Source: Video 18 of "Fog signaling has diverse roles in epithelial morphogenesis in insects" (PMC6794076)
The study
Fog is a secreted ligand that, in Drosophila, acts through the receptor Mist and the G protein subunit Concertina (Cta) to control epithelial cell shape. The authors knock down these components by RNAi, mainly in the beetle Tribolium, and also in a milkweed bug and a cricket, and study early development.

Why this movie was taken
It is part of the comparison across species, here the cricket Gryllus bimaculatus. Adult females were injected with dsRNA against Gb-mist (parental RNAi) and their embryos filmed; the text says controls came from buffer-injected females. Top panel: embryo labelled Wildtype; bottom panel: Gb-mist RNAi. Both carry a histone2B-EGFP transgene, so green marks nuclei; cell membranes are not labelled. Each panel is a maximum focus projection of one egg hemisphere, ventral view, anterior left, imaged at 25–27 °C. The printed clock runs from 0 to 39 hr, starting at an unstated embryo age. No scale is given.

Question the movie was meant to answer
How do the number, arrangement and movement of nuclei over the egg compare between the two embryos over time?

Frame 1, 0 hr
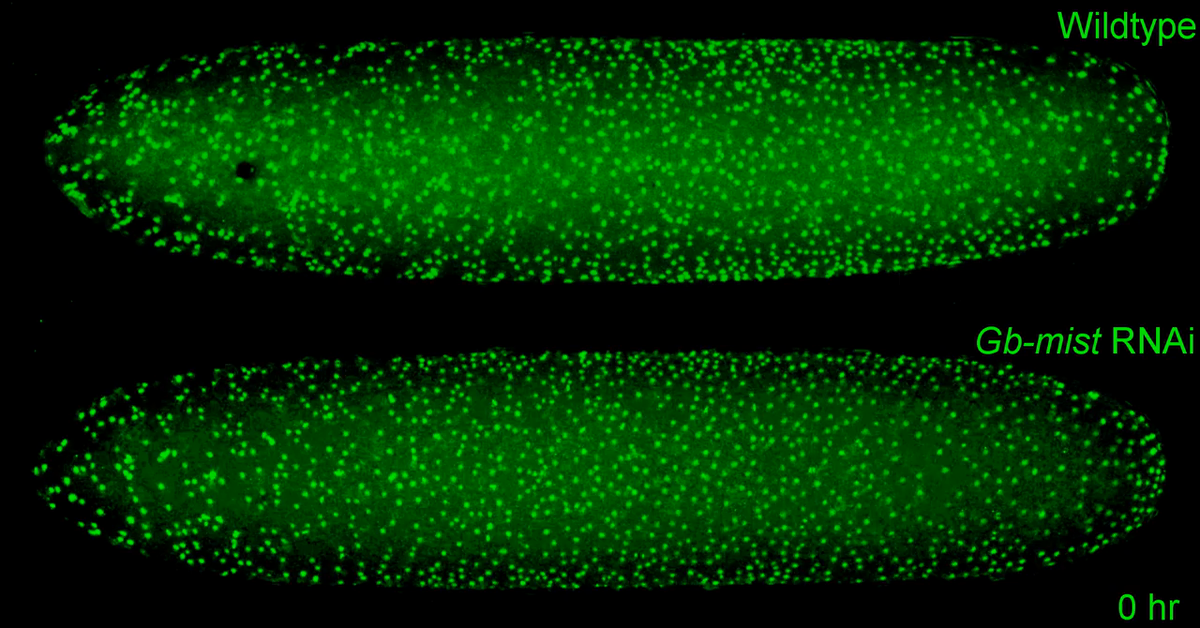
A cricket egg is a large yolk mass whose nuclei, after cleavage deep inside, spread to the surface and form a thin blastoderm. In Gryllus, other work shows that this blastoderm is first syncytial, and that cellularization and coalescence of the embryonic rudiment follow (PMC9259616). The rest of the surface layer becomes extraembryonic tissue over the yolk. In Drosophila, Mist is a receptor for Fog that acts through Cta and a Rho pathway to change cell shape (PMC8022937); if that holds in a cricket, its loss could disturb cell formation, contraction or cohesion of this sheet. The knockdown asks which of these steps a cricket needs it for.

At 0 hr both eggs are at blastoderm stage. Histone2B-EGFP marks separate nuclei from pole to pole. Ventrally they are spaced much alike in the anterior and posterior egg, thinning at the poles, with the middle closest-packed in the knockdown, and there is no compact germ rudiment yet. Crowding along the flanks may be an early lateral bias, but the egg's curvature exaggerates it. About 1,260 nuclei can be counted in the control and 1,170 in the Gb-mist RNAi egg, so nuclear multiplication and spread to the surface have largely succeeded despite the knockdown. Without a membrane label, we cannot tell whether these nuclei are already enclosed in cells.

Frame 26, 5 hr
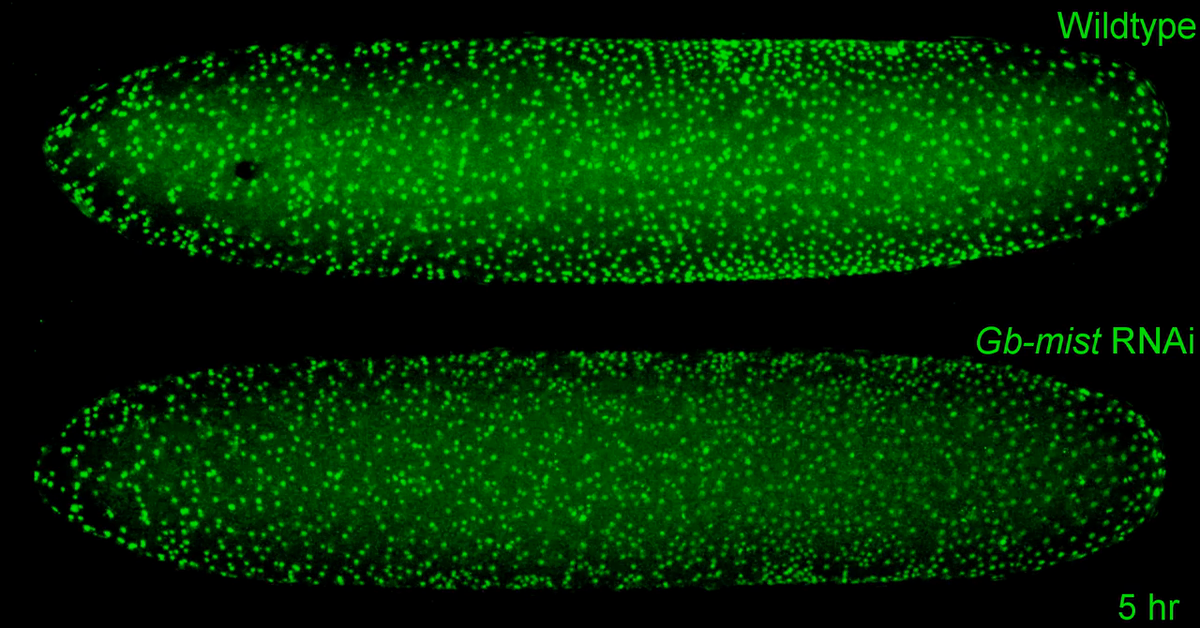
The control blastoderm is beginning to sort itself. Over the 5 hours, nuclei gather along both flanks of the middle-to-posterior egg, where the visible number rises by about a fifth and some line up in rows, while posterior ventral nuclei keep their spacing. This strengthens the earlier suggestion of a lateral bias, since egg curvature has not changed. The flanks are probably the paired precursors of the germ rudiment. Nuclei just ahead of mid-egg also drift posteriorly by 1 to 2% of egg length, so movement contributes, alongside probable cell shortening and division.

The Gb-mist RNAi blastoderm is not lagging. Its flank nuclei increase by more than a third, and from about 4 hr one posterior flank starts drawing them into a local cluster. Its visible total climbs by about a quarter, against a tenth in the control, most strongly toward the posterior, where ventral nuclei become dimmer and about 45% denser. The knockdown blastoderm therefore still proliferates, probably by the staggered, density-dependent divisions known from earlier Gryllus stages (PMC9259616) rather than one synchronous round. Cells can also still gather, but in a patch rather than along an even band. One embryo could simply be slightly further advanced, so a defect is not yet shown.

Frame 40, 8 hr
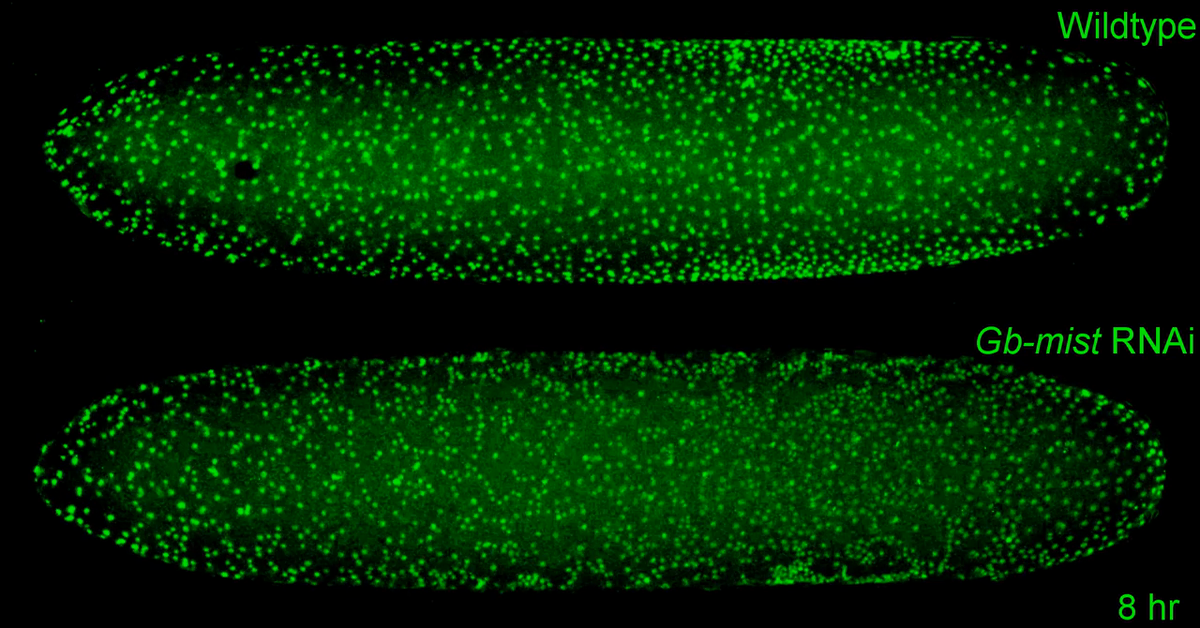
The control is continuing to sort germ rudiment from extraembryonic tissue. Its flank nuclei tighten into slightly denser patches in the posterior half, while ventral and polar nuclei keep their spacing. Nuclear number barely changes, so gradual movement or shortening of cells toward the flanks probably accounts for most of this, although hourly images would miss most mitoses.

The Gb-mist RNAi blastoderm crowds faster and less evenly. The cluster that began on one posterior flank is compact by 6 to 7 hr and persists, with irregular crowding on the opposite side. By about 7 hr some neighbouring nuclei line up in strings beside small nucleus-poor spaces. Posterior ventral nuclei grow another 40% denser, to nearly twice the control's density, consistent with continued division. Some ability to gather cells therefore remains, but the clustering is patchier than the control's smoother bands, which could reflect poorly coordinated contraction or cohesion. Slightly different egg rotation, a stage difference or incomplete knockdown could also contribute.

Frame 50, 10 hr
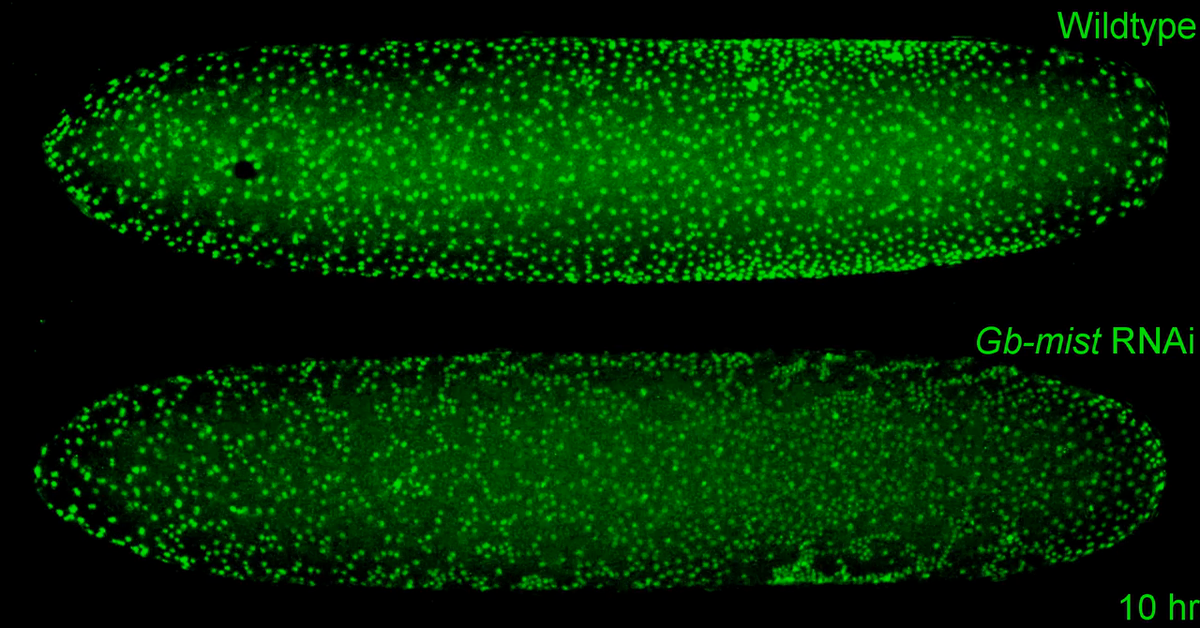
The control embryo keeps its blastoderm continuous while the flanks slowly compact. Nuclei in both posterior lateral bands pack a little tighter, and a short column of ventral nuclei seen at 8 hr disperses into more even spacing by about 9 hr. Cells that stay in contact, probably adjusting position and area together, would let the rudiment gather without opening holes in the sheet.

The Gb-mist RNAi blastoderm is instead clumping unevenly. Along both posterior flanks, nuclei draw into irregular clusters and strings beside widening nucleus-free spaces, and the compact patch noted earlier persists without growing into a smooth band. The control passed through no such gapped state in the recorded period, and the knockdown's ventral nuclei are already denser than the control's, so simple delay does not explain this. Cells probably still pull together locally, but the sheet does not share that tension evenly, perhaps because it is poorly joined or incompletely cellularized. Without membranes, tearing, cell loss and nuclei sinking into yolk cannot be separated.

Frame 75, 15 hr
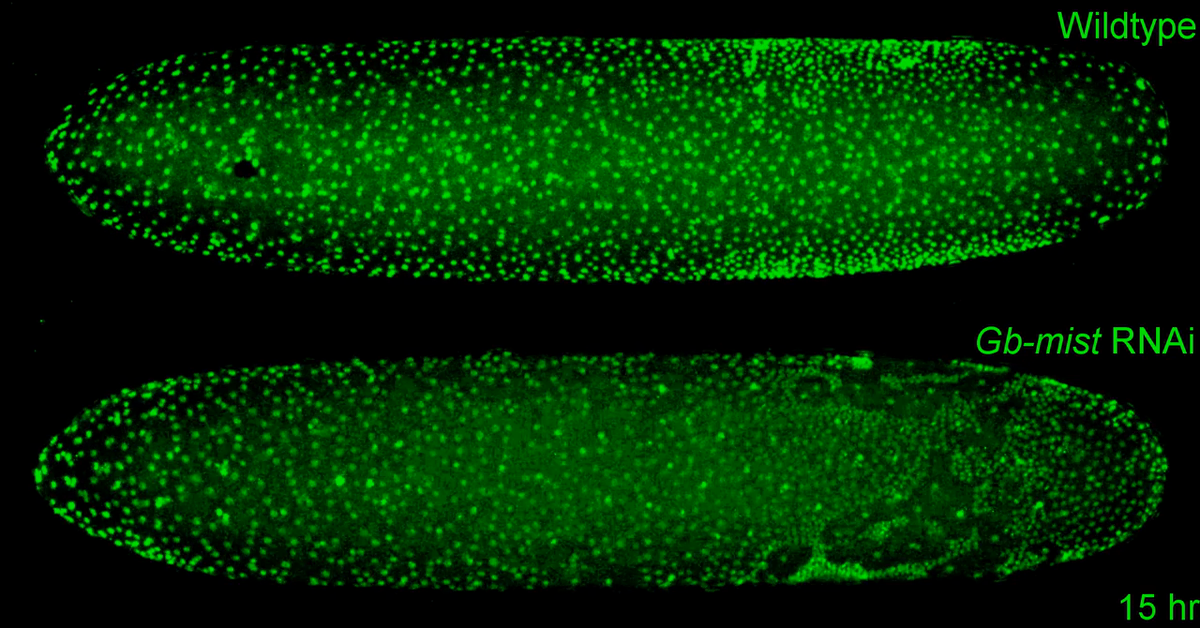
The Gb-mist RNAi blastoderm is breaking into cohesive pieces. Change is modest until about 12 hr, with gaps mainly along the flanks. Around 13 hr a nucleus-poor space opens on the ventral side of the posterior egg, and by 15 hr a ragged gapped zone partly separates a dense posterior cap of small nuclei from the middle sheet. Over the same hours, anterior nuclei drift toward the anterior pole by 1 to 2% of egg length while posterior ones shift the other way, so the sheet may be pulled from both ends. Islands and strands of tightly packed nuclei border the spaces, so neighbouring cells probably still adhere and contract. Failure looks more like tearing at weak points than a general loss of adhesion. A few larger, isolated nuclei lie within the gaps; they could be extraembryonic cells or yolk nuclei exposed beneath. Cell death or sinking into yolk could also enlarge the holes.

The control condenses further without holes. Both flanks move inward by 2 to 4% of egg width, and the evenly spaced posterior ventral nuclei become about a third denser, so the rudiments are already converging. The intact sheet supports a role for Mist in blastoderm integrity.

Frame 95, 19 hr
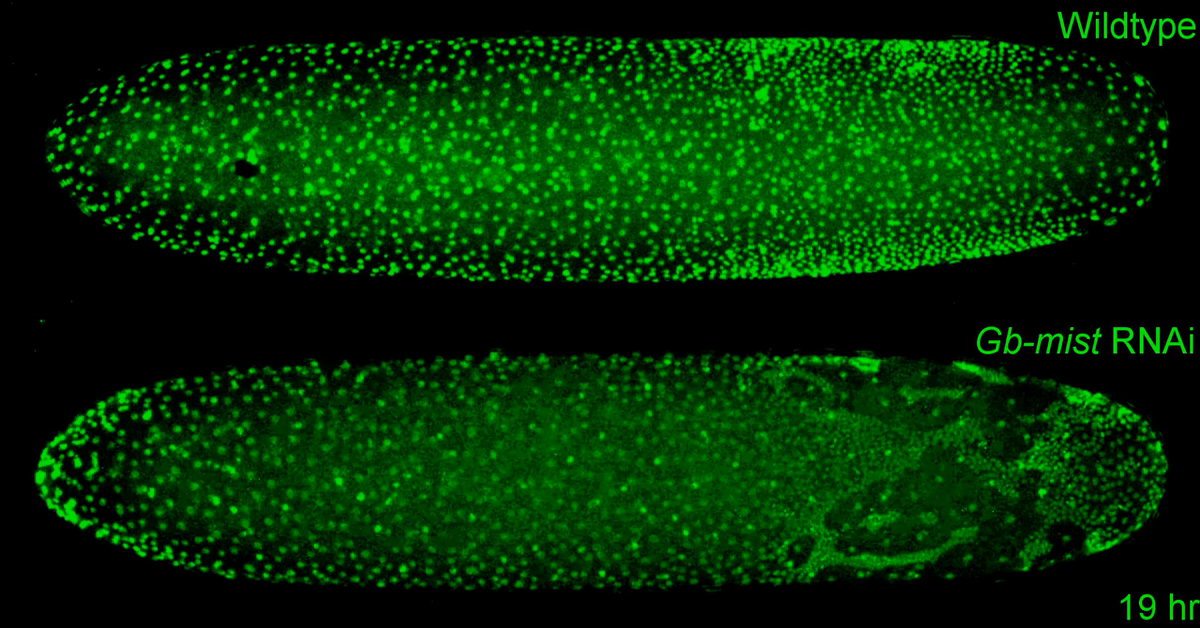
The Gb-mist RNAi blastoderm keeps coming apart as its cohesive pieces contract. The breaks widen steadily rather than in one sudden rupture: the ventral gap enlarges and joins spaces toward the flank, while the middle sheet's ragged edge draws back and its links to the posterior cap thin to narrow bridges. Meanwhile the cap's anterior margin and the flank strands become denser, so nuclei are at least partly being gathered away from the gaps rather than simply lost. Retained actomyosin tension pulling on weakly joined cells would explain this.

Large, well-spaced nuclei persist inside the gaps, one near the centre of a rounded hole beside the cap. Flat extraembryonic cells may therefore cover these areas, making "tear" too strong a word, but exposed yolk nuclei remain possible. Anterior nuclei keep drifting anteriorly and begin to crowd at the anterior pole from about 16 to 17 hr, so redistribution reaches beyond the broken region.

The control goes on converging. Both posterior flanks move further inward, its posterior tissue shifts toward the pole, and ventral nuclei there become nearly 30% denser within an unbroken sheet. Inward movement and division probably both add to this.

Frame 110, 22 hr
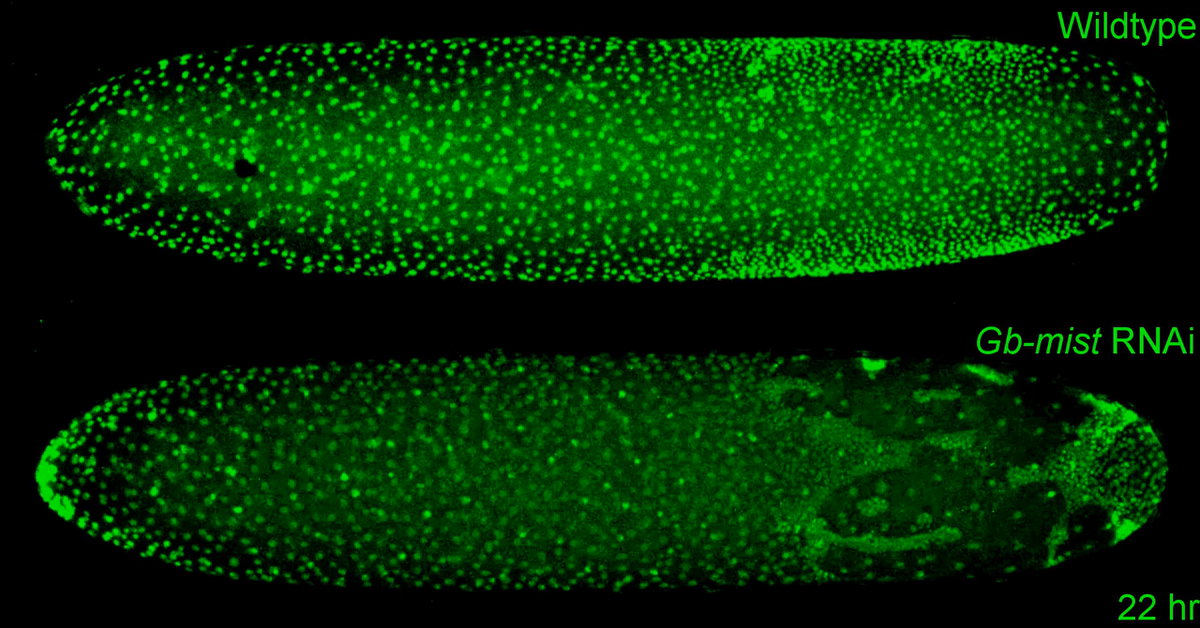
The Gb-mist RNAi blastoderm completes its separation into pieces. By about 20 to 21 hr the last narrow bridges between the middle sheet and the posterior cap give way, stranding a small island of packed nuclei between them. Both sides then draw back: the sheet's edge shrinks to a tapering wedge, while the cap retreats toward the posterior pole and its margin grows denser. Gap borders also become smoother and more rounded, as expected if each coherent piece contracts under its own tension once nothing pulls back.

Large nuclei inside the gaps stay well spaced and shift by less than 1% of egg length, in no common direction, while packed tissue retracts past them. They are about as large as nuclei in the anterior blastoderm, so they probably belong to a different population from the packed cells, more likely flat extraembryonic cells, though yolk nuclei remain possible. At the anterior pole, nuclei compact into a tight clump beside a thinned zone, so abnormal gathering is not confined to the posterior.

The control sheet stays unbroken. Its converging flanks and their ventral tissue also move posteriorly, and nuclei in front of the posterior pole become about half again as dense.

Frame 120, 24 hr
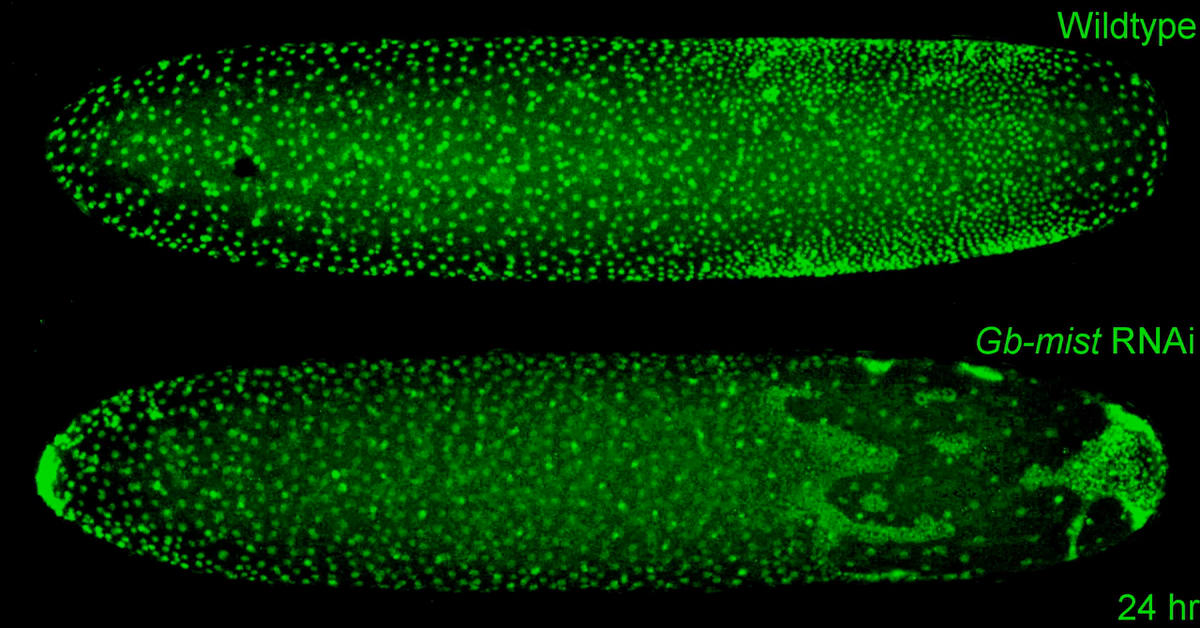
The separated pieces of the Gb-mist RNAi blastoderm are rounding up, as cohesive epithelial fragments would if each contracted under its own tension. The middle sheet's wedge draws back into a blunt tongue, clearing the packed island that it nearly touched at 22 hr, and that island shortens into a rounder patch. The posterior cap shrinks toward its pole and its nuclei crowd together, while a side strand to the flank is stretched thin, suggesting that it still bears load. These shifts are gradual, with no new large rupture.

Large nuclei remain dispersed across the gaps while packed tissue retracts around them, so a separate extraembryonic or yolk population still fits. The anterior clump also tightens into a compact crescent.

In the control, posterior ventral nuclei become slightly closer and more row-like, and the dense flank's anterior limit shifts a little posteriorly. The rudiment is therefore probably condensing toward the posterior and ventral midline, within an unbroken sheet.

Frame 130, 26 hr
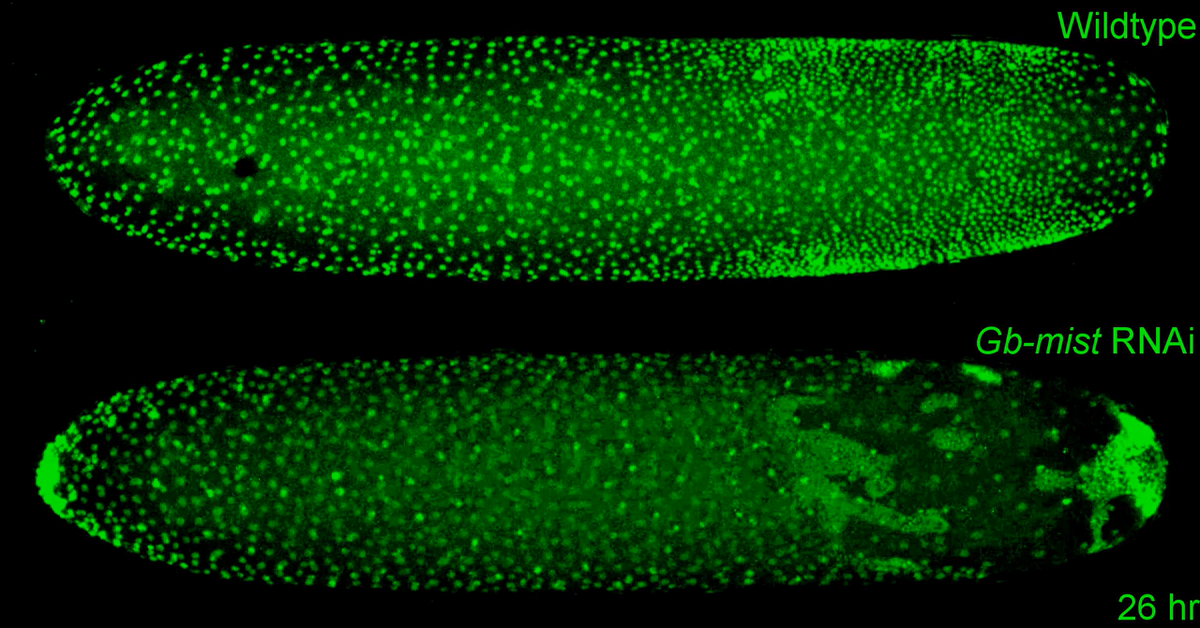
The Gb-mist RNAi fragments keep contracting, and some now draw together instead of only tearing apart. The middle sheet's two posterior tongues converge, mostly by about 25 hr, so the pocket between them narrows to a slit, and the small cluster inside it comes to lie against one tongue. Tension around the pocket's edge could pull it shut, and renewed contact might let the pieces rejoin, but nuclei cannot show whether junctions form.

The posterior cap gathers further toward its pole. Its side strand shortens and is carried posteriorly without snapping, narrowing the hole beside it, while the cap's anterior finger thins at its neck, perhaps close to pinching off. The free island rounds into an oval. On the flank beside the tongues, a packed patch and a row of nuclei move inward from the egg's edge, so tissue may also be arriving from the hidden dorsal side. Large nuclei remain scattered across the gaps, again suggesting a separate population.

In the control, the packed posterior ventral nuclei stand out more clearly from the sparse pole, consistent with rudiment condensation in an intact sheet.

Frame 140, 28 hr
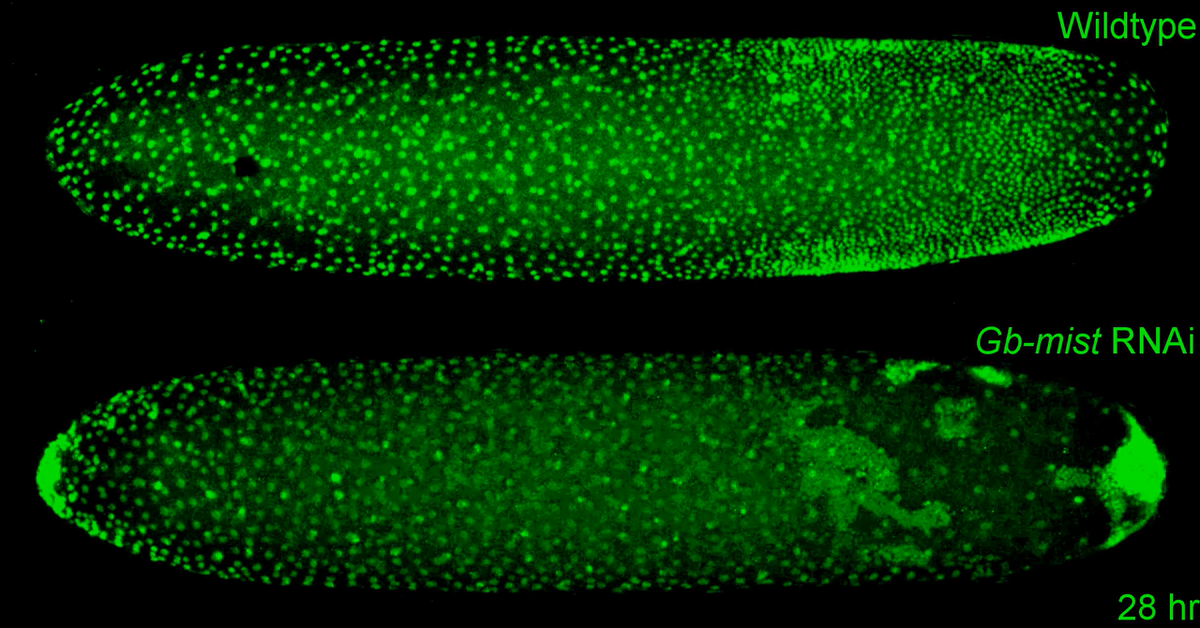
The Gb-mist RNAi fragments are now fusing as well as contracting, which strengthens the earlier suggestion that they can rejoin. Two free islands in the gap draw together, touch by about 27 hr, and form one compact patch around a nucleus-poor centre by 28 hr. The slit between the middle sheet's tongues largely closes, and the small cluster inside it blends into the sheet, leaving tiny holes. Cells evidently keep enough adhesion to cohere, so Mist loss has probably not abolished it; perhaps tension is unevenly balanced across the sheet. What brings separate islands together is unclear: crawling, unseen links or yolk movement are all possible.

The posterior cap packs into a dense mass and its side strand draws in, shrinking the adjacent hole. The anterior finger's neck is now barely visible, so it has pinched off or nearly so. Large nuclei still lie scattered across the gaps.

In the control, the packed territory advances toward the posterior pole, where ventral nuclei become about a third denser in two hours, while its flanks keep moving inward and posteriorly. The rudiment is therefore condensing by bulk movement within an unbroken sheet.

